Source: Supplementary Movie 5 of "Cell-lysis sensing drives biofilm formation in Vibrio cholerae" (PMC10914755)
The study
The authors grow Vibrio bacteria, mainly V. cholerae, with lytic phage, with mechanically produced cell lysate or with the polyamine norspermidine, and follow growth and biofilm formation by microscopy and reporter assays.

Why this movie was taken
It extends the tests to three other Vibrio species. Brightfield timelapse, no fluorescent marker; multicellular structures attenuate more light than planktonic cells. Nine panels. Rows, top to bottom: V. anguillarum, V. parahaemolyticus, V. vulnificus. Columns, left to right: untreated, + norspermidine (a polyamine found in Vibrio cytoplasm; 100 µM unless otherwise stated), + self lysate (lysate of the same species). The row and column labels are in the first frame but not in the last. Per the methods, cells grew statically in 96-well plates at 30 °C in M9 minimal medium with dextrose, casamino acids and extra 2% NaCl, and were imaged with a 4x air objective every 30 min. Printed clock 00:00 to 17:00 h. Scale bar 500 µm.

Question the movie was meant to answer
How does the growth of each species, as single cells or as multicellular structures, compare over time between the three conditions?

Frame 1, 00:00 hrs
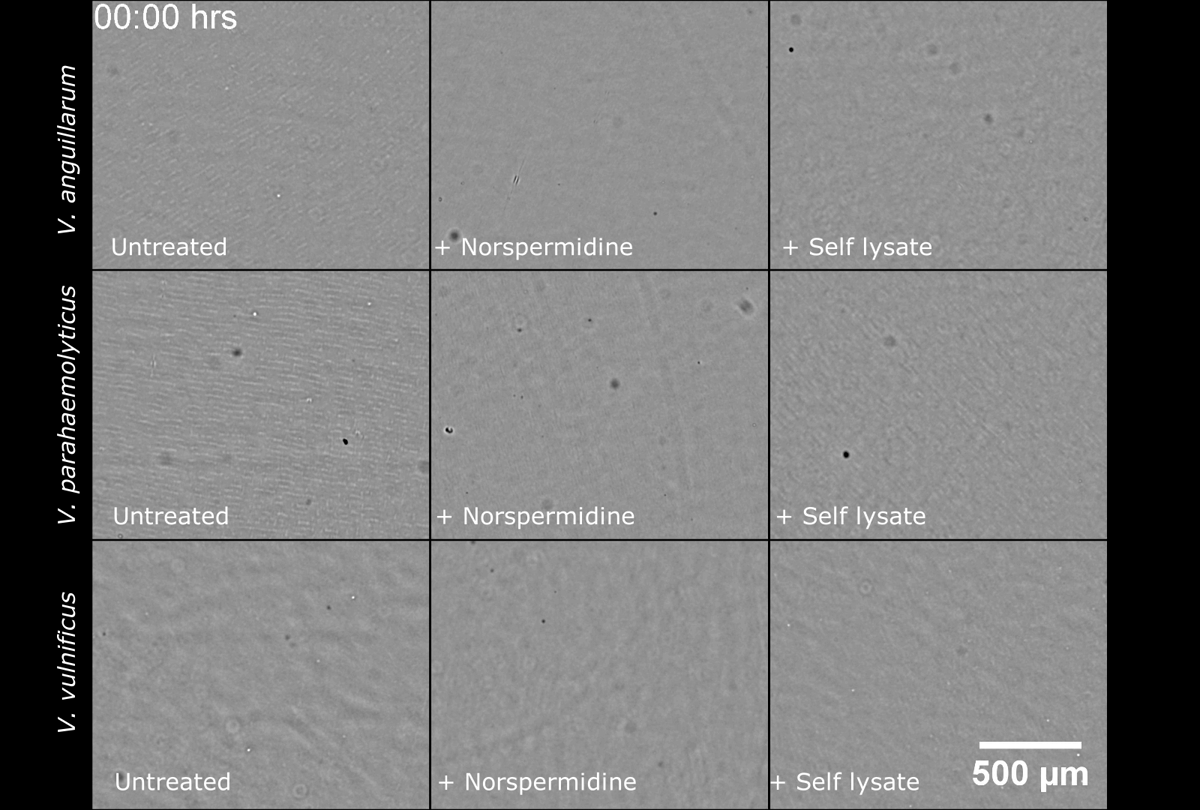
Three marine Vibrio species are starting to grow in still, salty minimal medium, where each cell's descendants can either swim free or stay together in a matrix-bound community. In V. cholerae, that choice depends largely on the second messenger cyclic-di-GMP: high levels switch on matrix genes and repress motility. Periplasmic norspermidine, bound by NspS, shifts the membrane enzyme MbaA toward making cyclic-di-GMP (PMC8967002). Because norspermidine is normally held in the cytoplasm, its appearance outside could tell survivors that relatives nearby are lysing, from phage for instance, and that sheltering in a biofilm may pay. The experiment asks whether V. anguillarum, V. parahaemolyticus and V. vulnificus respond similarly, comparing the pure polyamine with whole self lysate, which also carries nutrients, DNA and other molecules.

At time zero, none of the nine cultures has built a recognizable multicellular structure, and single cells are barely resolvable at 4x. The display evens out each field's local brightness, so clusters will show but uniform planktonic density will not. The few isolated dark specks occur in treated and untreated wells alike and are probably debris, so they say nothing about aggregation. No treatment effect is visible yet, giving all three species a similar, cluster-free baseline.

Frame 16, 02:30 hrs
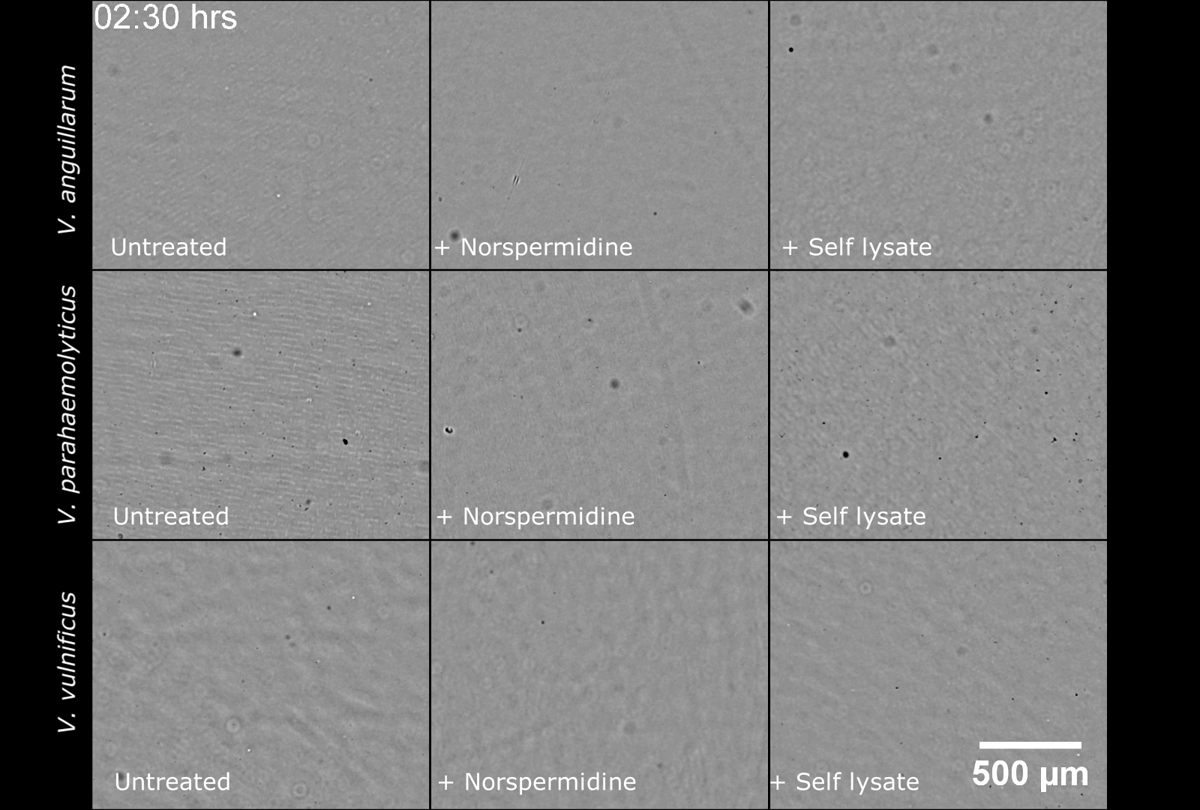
V. parahaemolyticus is the first species to form what look like small multicellular clusters. With self lysate, its well goes from almost no new specks to about 50 compact, light-attenuating ones, mostly during the last hour. The untreated well gains nearly as many over the same period, but they are smaller: only about three exceed roughly 14 µm, against about fourteen with lysate. Lysate's first visible effect is therefore larger clusters rather than more of them, in a process this species can start unaided. Many specks are about 10 to 25 µm across, too large for single cells. They could be founder cells' descendants staying together, or cells clumping and settling; frames 30 minutes apart cannot separate these. Lysate might act as a signal, as food, or as sticky DNA and debris.

Norspermidine alone has produced no comparable clusters, an early hint that it does not reproduce the lysate effect here. V. vulnificus with lysate has gained only a few specks, and V. anguillarum is essentially unchanged, so both remain sparse. The original large specks have neither grown nor moved, supporting debris.

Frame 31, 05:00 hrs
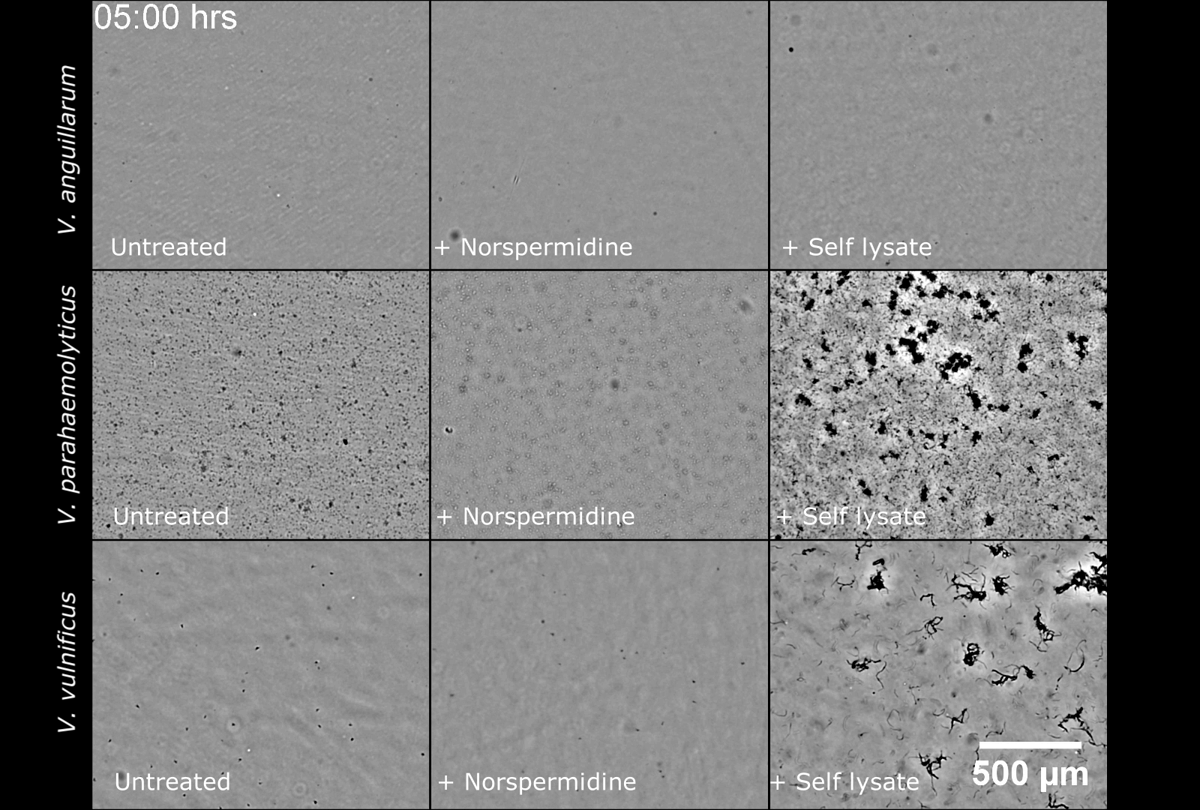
Self lysate now drives rapid multicellular growth in two species, each building a different architecture. V. parahaemolyticus goes from specks to compact clumps by 04:00, and neighbouring clumps join by 04:30. By 05:00 the largest mass has broken up or rearranged, and fine grains fill the spaces between clumps, probably new small clusters, settled cells or cells shed from clumps. V. vulnificus instead makes curved threads from about 03:30, which lengthen and then fold into tangles. Daughter cells that stay attached as they divide would produce such cords, which bend as they lengthen, though threads also seem to join; at 4x, chains and bundles look alike.

Untreated V. parahaemolyticus forms only small, dense specks, and with norspermidine only faint, evenly spaced ones, possibly partly from defocus. V. vulnificus without lysate has just scattered specks. Norspermidine alone therefore does not mimic lysate, though extra nutrients could contribute to lysate's effect. V. anguillarum remains sparse in all three conditions.

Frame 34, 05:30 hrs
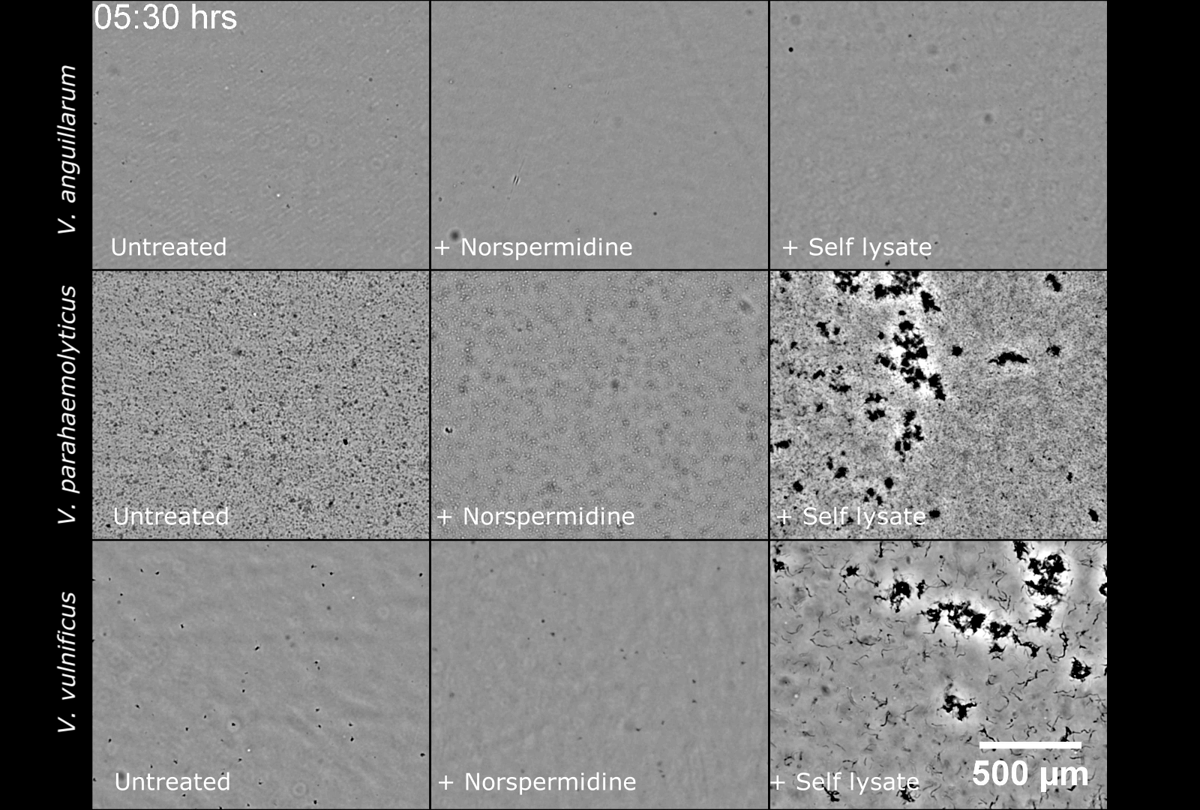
In both lysate-responding species, clumps now seem to grow by gathering as well as by cell division. In V. parahaemolyticus, scattered clumps are replaced within 30 minutes by a loose band of larger ones, leaving nearly half the field almost free of them. Division cannot relocate biomass that far, so the clumps are probably weakly anchored, drift in slow currents or with plate movement, and stick on contact. Some may also have left the field. An even carpet of fine grains remains, probably small clusters or settled cells.

V. vulnificus tangles have likewise been replaced by dense aggregates lying in a row, while many short threads occupy the spaces between. These could be new chains growing up or pieces carried in.

Untreated V. parahaemolyticus also thickens into a denser carpet of small specks, so it is growing well without building large clumps. Its norspermidine well more than doubles its faint specks, so it is growing too, though less visibly. V. anguillarum with lysate shows a first handful of new specks, too few to call a response; its other wells, and V. vulnificus without lysate, are essentially unchanged.

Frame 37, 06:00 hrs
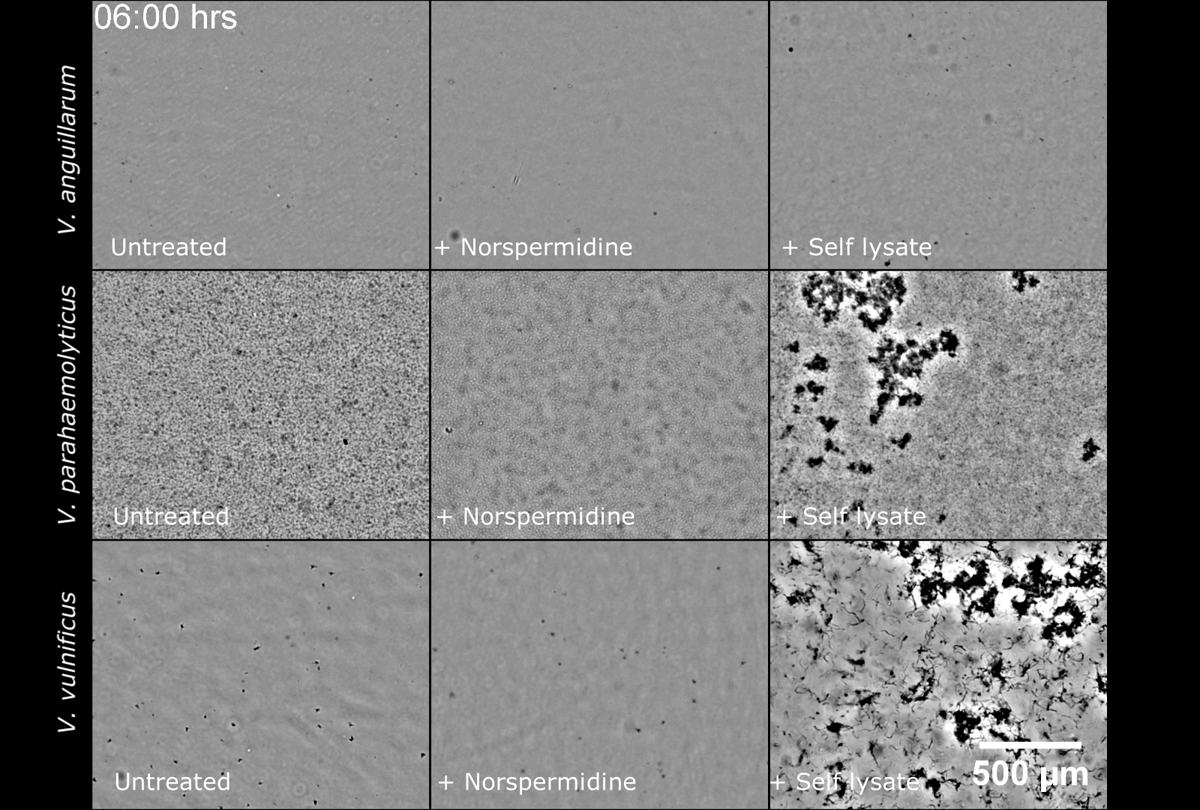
Both lysate-treated species are consolidating their communities. V. parahaemolyticus clumps have gathered into two large, open masses and fewer small clumps remain. The original lumps still show as lobes with gaps between them, so clumps probably stick on contact, held by matrix or other adhesive material, rather than fusing smoothly. The grains between them are finer and more even, consistent with dispersed cells multiplying, although some grains may have been swept into clumps.

V. vulnificus adds more biomass: its aggregates thicken into a broad bank, and many threads between them become bushy tangles. Because the open areas fill too, growth probably contributes alongside gathering, though drift into the field is possible.

Untreated V. parahaemolyticus becomes a finer, denser carpet, and its norspermidine well fills with fine texture, suggesting growth there too. Growth alone therefore does not produce large clumps by this time, which weakens a purely nutritional explanation for lysate. V. anguillarum with lysate now has about 20 small new specks, roughly twice as many as 30 minutes ago, possibly a late start. Its other wells, and V. vulnificus without lysate, change little.

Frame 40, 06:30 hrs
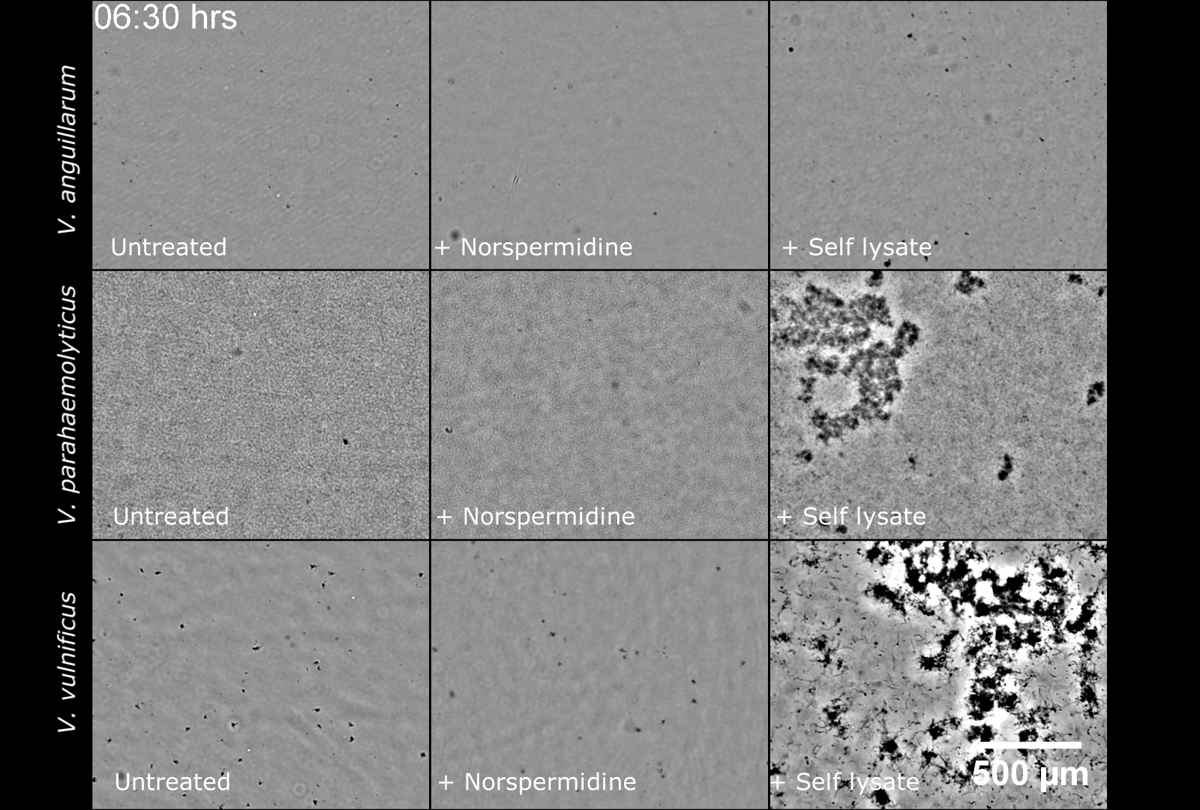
The two lysate-driven communities are now diverging. V. parahaemolyticus keeps gathering: the separate clumps at the edge of its main mass have joined it in a lobed network around an open gap. The network also looks paler than the compact clumps did at 06:00, but all three V. parahaemolyticus wells lose contrast together, and fixed particles in the norspermidine and lysate wells pale as well. A thickening planktonic population probably veils everything beneath it, so the paling is not evidence of dispersal. An isolated clump has appeared in open space, more likely carried in than grown within 30 minutes.

V. vulnificus aggregates stay dense and have rearranged into a branched bank, while fewer, shorter threads remain beside it. The bank has probably collected threads as well as grown.

Untreated V. parahaemolyticus loses most of its distinct specks to a fine, even texture, and the norspermidine well loses its coarser ones. They may be transient groupings breaking up, or may be hidden by the same turbidity.

V. anguillarum with lysate begins to respond: its small new specks more than double to about 55, while its untreated and norspermidine wells gain only a few.

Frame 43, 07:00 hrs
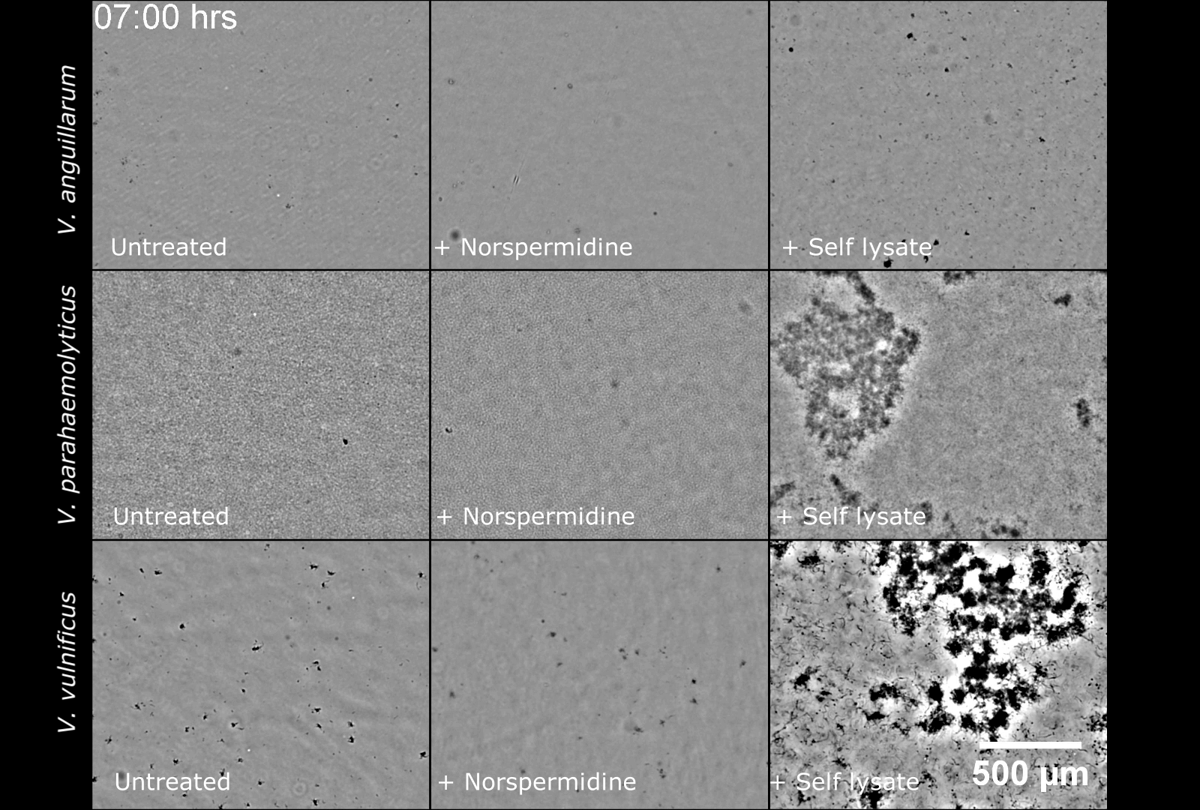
V. anguillarum is now responding more clearly to self lysate, hours after the other two species: its fine new specks again more than double, to about 140 scattered through the well, and the first ones darken where they sit. Its untreated well gains only a few and its norspermidine well almost none. The specks could be young clusters or settling cells, and whether they enlarge will help tell which.

V. parahaemolyticus draws its open network into one lobed sheet, largely closing the central gap. Clumps probably pack together and stick, with growth filling in between. The sheet pales further, but so does the separate clump at the far side. Paling in both suggests a shared cause, most simply a denser planktonic population above them, although looser packing or lifting from the focal plane could add. The sheet's intact outline argues against wholesale dispersal.

V. vulnificus keeps its aggregates dense, gathering outlying ones into a tighter bank, while short threads persist or renew between them.

Norspermidine-treated V. parahaemolyticus develops a clearer fine grain, resembling the untreated well. It is probably multiplying as dispersed cells, without building clumps.

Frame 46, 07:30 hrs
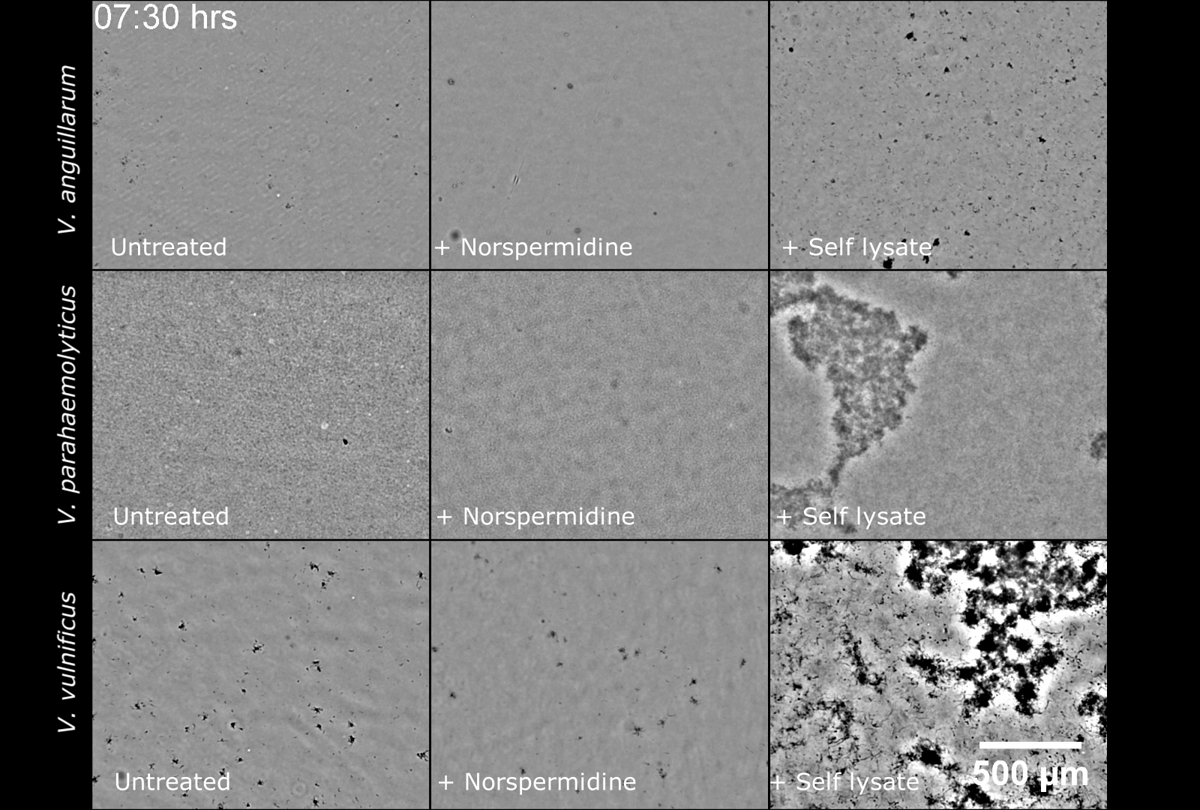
V. anguillarum strengthens its delayed lysate response: the fine specks in its lysate well more than double again within 30 minutes and become more distinct, while its untreated well gains about two dozen small ones and its norspermidine well stays sparse. They are probably young clusters, although settling could add some.

V. parahaemolyticus pulls its sheet into a more continuous, tapering body whose central gap has mostly filled, with a narrow strand reaching a neighbouring mass. That strand suggests cells held together by matrix or other adhesive material and stretched as the masses drift. The sheet remains pale, while surrounding grains fade into a smoother background. Small clusters may have been swept up or dispersed, but fixed particles in the norspermidine well fade too, so a denser planktonic culture could simply be hiding them.

V. vulnificus keeps its dense bank, while short threads beside it thicken into bushy tangles, consistent with continued growth plus capture of neighbours. Without lysate, some of its specks look slightly larger and more branched in place, showing slow clustering even in untreated and norspermidine wells.

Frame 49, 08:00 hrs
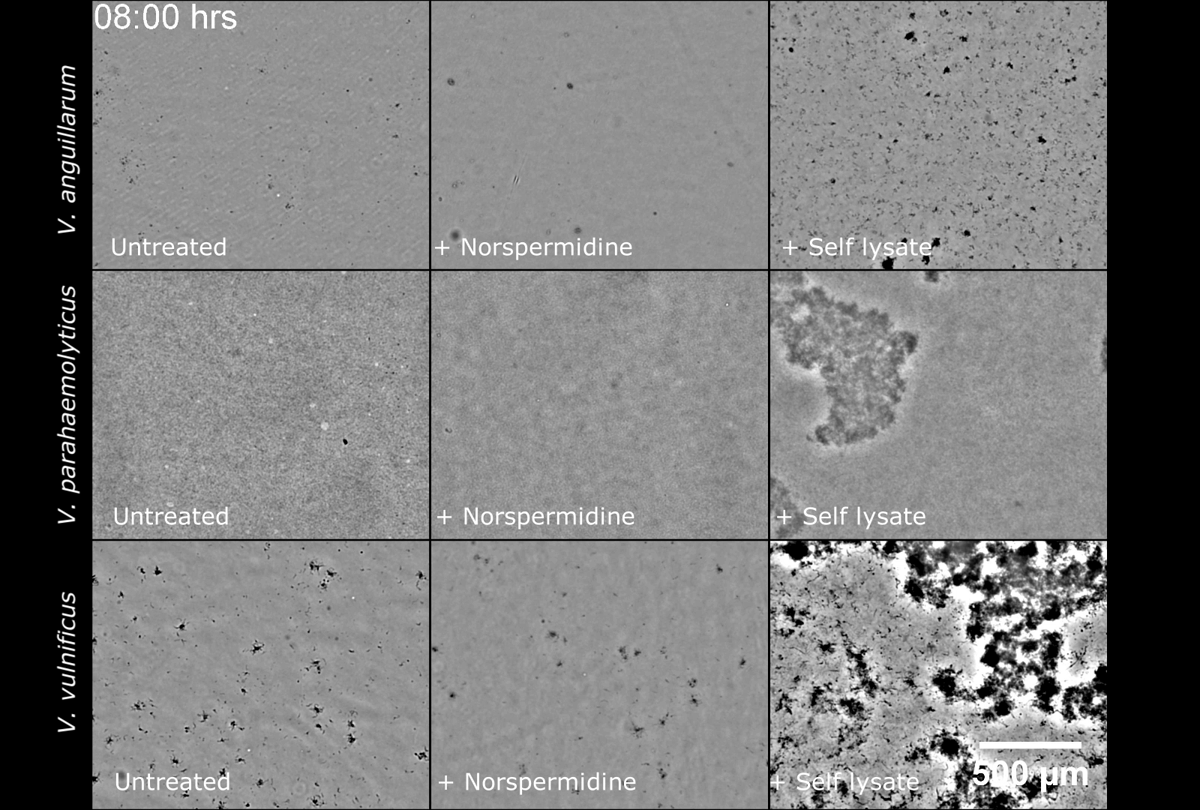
V. parahaemolyticus shows the limits of its cohesion. The strand that tied its sheet to the neighbouring mass has parted: the sheet now ends in a blunt, hooked lobe, and the neighbour has retreated to the edge of the field. The strand probably snapped as the masses drifted apart, and its stump was drawn back into the sheet. The sheet itself stays whole, so this is breakage at a thin link rather than dispersal.

V. vulnificus with lysate condenses its threads into fewer, denser tangles, clearing space around them, while its bank rearranges into linked clumps.

V. anguillarum strengthens its delayed lysate response: many specks darken and enlarge where they sit, which favours attached, growing clusters over settling cells. Untreated and norspermidine-treated V. vulnificus specks also extend more branches in place, supporting slow clustering without lysate, with no evident boost from norspermidine. V. parahaemolyticus without lysate remains finely textured and clump-free.

